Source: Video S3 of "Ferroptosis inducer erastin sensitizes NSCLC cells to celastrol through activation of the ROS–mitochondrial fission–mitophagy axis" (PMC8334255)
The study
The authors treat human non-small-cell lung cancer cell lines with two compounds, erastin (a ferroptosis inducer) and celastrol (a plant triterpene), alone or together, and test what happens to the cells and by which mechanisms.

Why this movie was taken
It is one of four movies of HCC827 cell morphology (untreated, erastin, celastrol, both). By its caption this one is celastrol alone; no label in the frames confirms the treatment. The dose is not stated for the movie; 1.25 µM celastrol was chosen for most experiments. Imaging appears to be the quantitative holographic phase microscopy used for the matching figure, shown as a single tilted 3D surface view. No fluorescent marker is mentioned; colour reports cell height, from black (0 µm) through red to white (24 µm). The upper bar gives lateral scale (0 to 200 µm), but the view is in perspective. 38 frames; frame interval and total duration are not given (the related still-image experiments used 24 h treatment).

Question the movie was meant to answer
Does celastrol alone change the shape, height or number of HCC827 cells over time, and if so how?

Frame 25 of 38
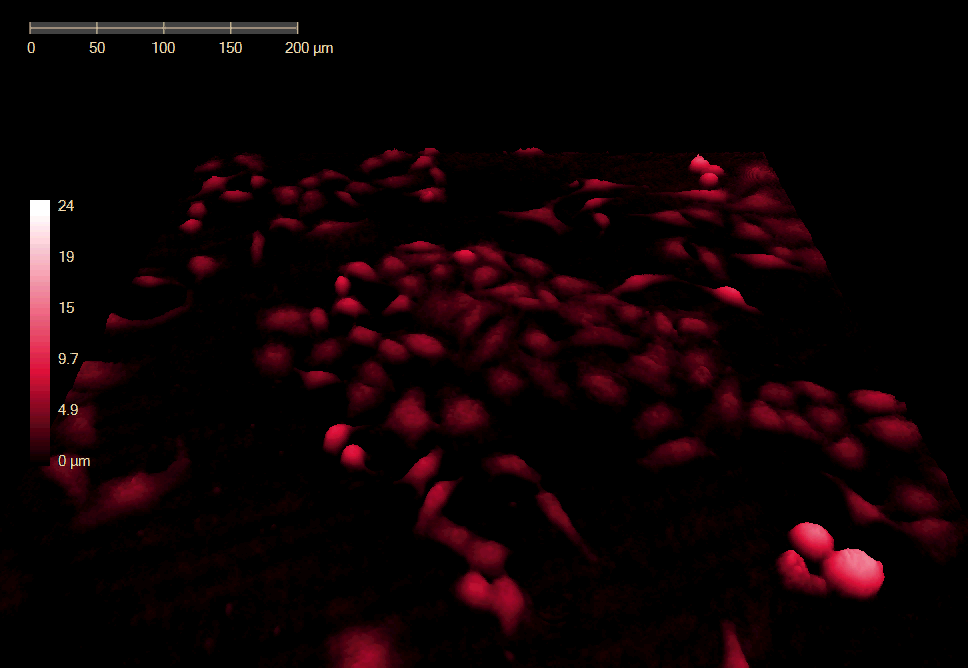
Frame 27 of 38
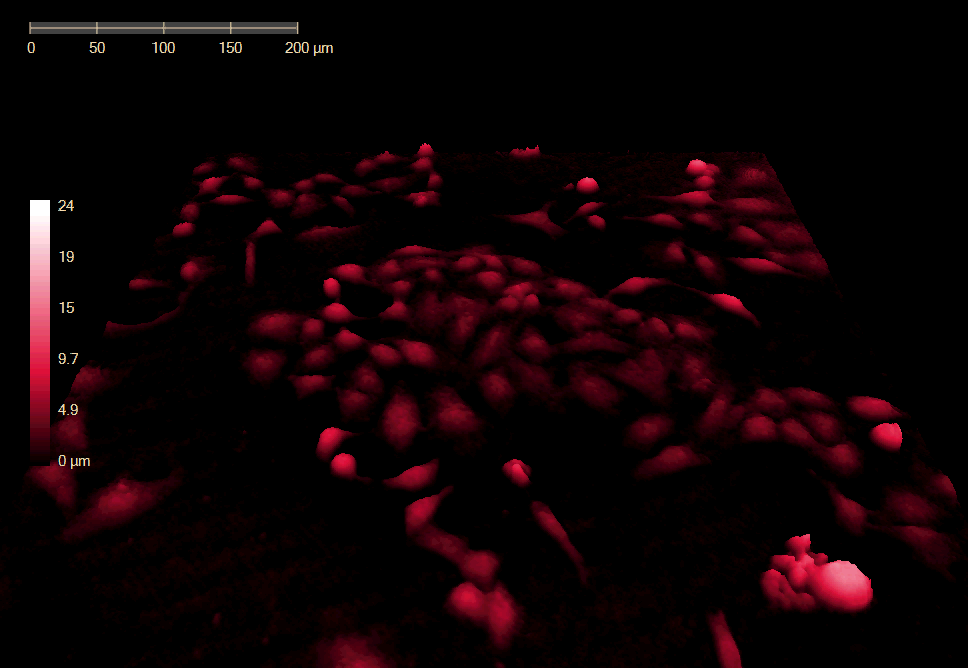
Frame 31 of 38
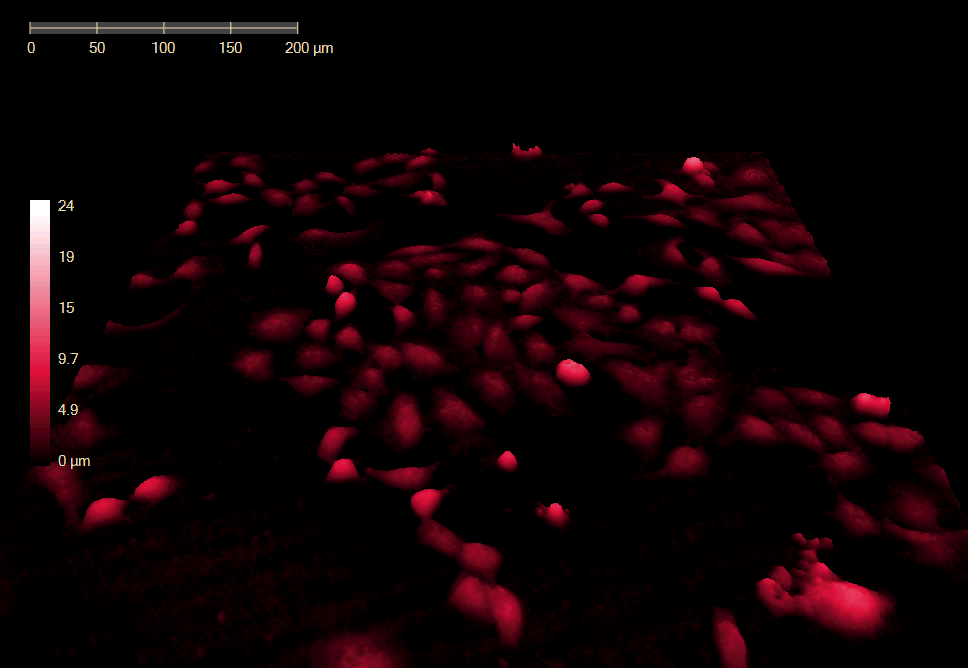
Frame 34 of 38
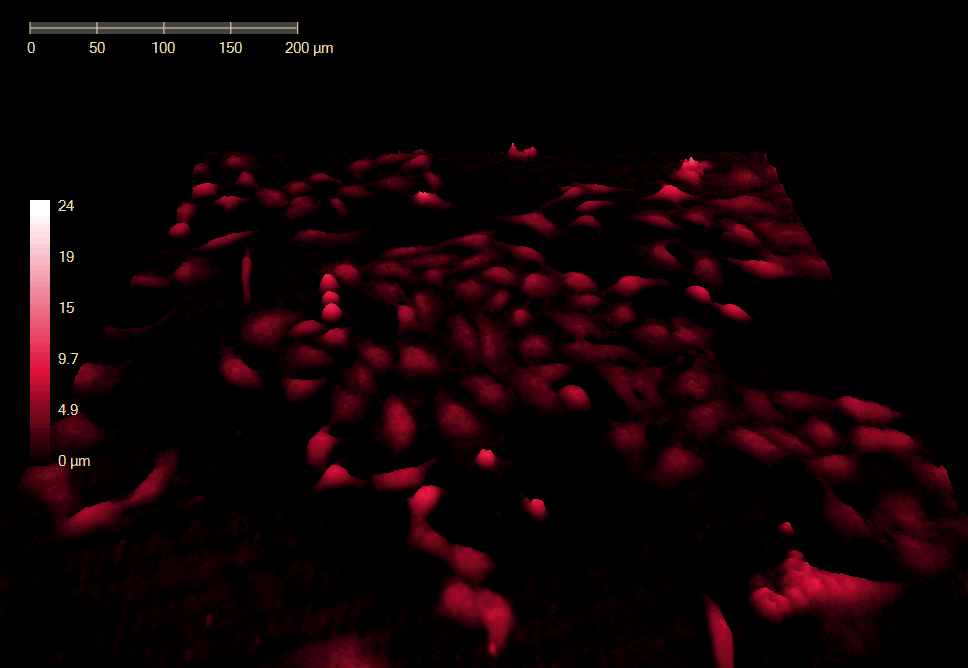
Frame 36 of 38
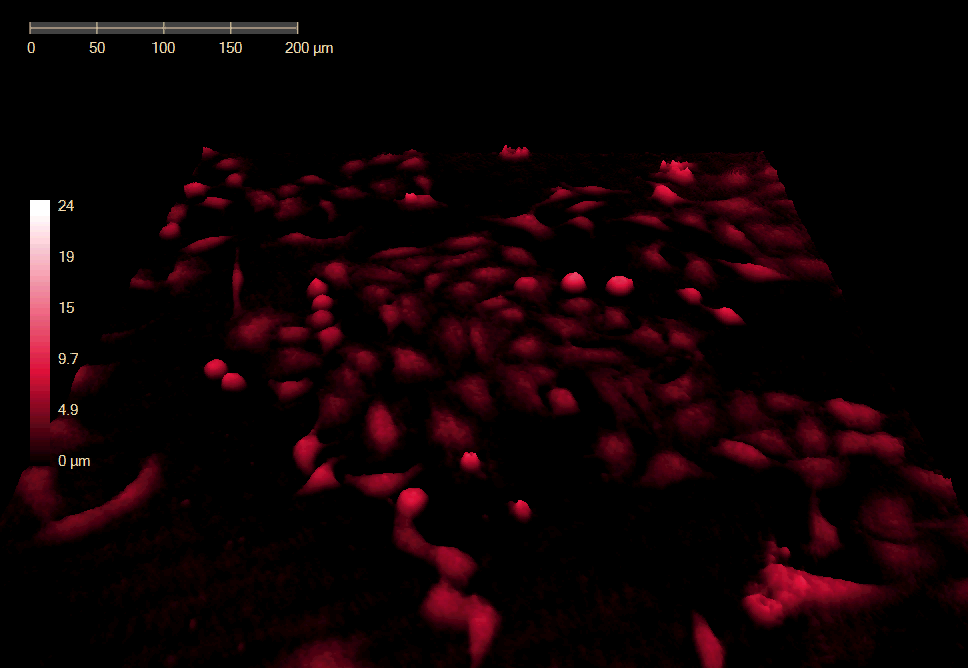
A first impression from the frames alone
Dying cell throws out a beaded, branching string of small bodies. Frames show the smooth round cell become a cluster of lobes, then a narrow row of small round bodies projecting toward the island and forked at its tip in frames 30-31, reduced by frame 33 to about one separate fragment. Beads-on-a-string protrusions that help fragment dying cells are known from some apoptotic immune cells. That this carcinoma cell makes a similar structure is inference. Ordinary blebs caught on retraction fibres, or separate fragments lined up by perspective, could look the same.

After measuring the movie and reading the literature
Dying lung cancer cell breaks into beaded row
One small round lung cancer cell breaks into knobs that lie in a short forked row for two frames and then separate; the breaking up looks like ordinary cell death, while the row was seen in only this one of four fragmenting cells and what made it was not tested.

What made the row cannot be tested from this movie: there is no death marker, membrane label, inhibitor or fast imaging. What can be seen is one event, in one of four fragmenting cells measured.

In the right foreground three bodies meet: a corpse blebbing since about frame 18, a small cell that rounds up by frame 23, and a long flat cell that contracts into a bright ball at frame 25, becomes two-lobed at 29 and flattens from 31. The last sequence looks like mitotic rounding, which is inferred. The small cell is the one that fragments.

It turns from smooth to lobed between frames 25 and 26. In frames 30 and 31 its knobs form a stalk with a T-shaped tip. The narrow part measures 9, 18.5, 39 and 43 pixels in frames 28 to 31 and at most 23 afterwards. In frame 30 the signal along it stays above background; in frame 31 one fork arm has a gap, and by frame 33 a body stands clear. Drift over frames 27-31 is about a pixel. The forked row is real but lasts two frames.

The first reader proposed a beads-on-a-string protrusion. The lengthening and the bridged signal fit it. Against it, no string is resolved, there is one short row, and the monocyte study found such strings multiple and up to eight cell lengths long, and not in the squamous or cervical epithelial cells it tested. Frames are probably tens of minutes apart (inferred), so outgrowth cannot be followed.

Ordinary fragmentation is favoured because the bodies are uneven, rearrange every frame and partly remain on the large cell's edge. One measurement weakens this reading: none of three other fragmenting cells, two in this movie and one untreated, gave a comparable row, though they are smaller on screen. Fragments on retraction fibres remain a rival: dying epithelial cells leave tracks, but no fibre was visible in frames 19-24 and the cell's one visible tail pointed elsewhere.

A drug effect cannot be claimed. Knobbly fragmentation occurs in the untreated movie too; the row itself does not, but one cell cannot carry a comparison.

The paper says celastrol alone did not change morphology or apoptosis. Its holographic figure is too coarse to show fragments and its Annexin plots fit rare deaths. Blebbing and fragmentation in phase movies are known. Only the short forked row in a carcinoma cell would be new, and it needs membrane labelling at minute intervals.

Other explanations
1. Active beaded protrusion, about 15%. For: lengthening 9, 18.5, 39, 43 px over frames 28-31, fork, detachment, bridged signal in frame 30. Against: 1 of 4 cells; no string resolved; one row about a cell diameter long, whereas monocyte strings reach eight cell lengths and are multiple, and that paper did not find them in squamous epithelial, cervical epithelial or neuronal cells. Interval probably about 40 min (inferred from 24 h), too long to follow outgrowth.
2. Fragments on retraction fibres or a footprint left by B or C, about 15%. For: both cells had just contracted; apoptotic adherent cells including A549 leave such tracks. Against: B's visible tail in 20-22 pointed toward C; no fibre seen in the later bead area in frames 19-24 (maximum 41, in a noisy frame). A fibre below phase noise is not excluded.
3. Perspective or phase artefact alone, about 5%. For: tilted height surface. Against: same bodies in several frames, low background, small drift in 27-31.

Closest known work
Nearest: PMC4490561 (opened, passages), beaded apoptopodia of apoptotic monocytes. Same: row of bodies, bodies shed. Differs: monocytes, multiple long strings, mostly 2 min imaging; not found in A431, HeLa, SH-SY5Y. Left as possibly new: one short forked row in one carcinoma cell, string unproven.
PMC12528690 (opened, passages), footprint of death in A431, HeLa, A549 and others. Same: adherent epithelial cells, contraction, vesicles left. Differs: membrane tracks on the substrate, labelled.
PMC6994697 (opened, passages), phase imaging of apoptotic blebbing and lytic death in prostate lines. Same: label-free movies of blebbing. Differs: no beaded rows in passages read.
PMC6271537 (search opening only), celastrol-induced apoptosis in other NSCLC lines.

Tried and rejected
Claim that untreated S1 shows a similar row: withdrawn after measurement (about 19 px scaled against 39-43 px); only fragmentation is shared. Automatic knob counting over all movies: fires on crowded living cells, not used. Search for a pre-existing fibre: frames 25-27 not used because a neighbour enters the box. Exact lengths in µm: perspective view. The narrow-structure test was tuned on this movie, and its comparison scaling (1.47, 1.06) is an estimate; the smaller, more distant cells are less well resolved, so short rows could be missed there. A link to celastrol: not testable with one row in one cell.

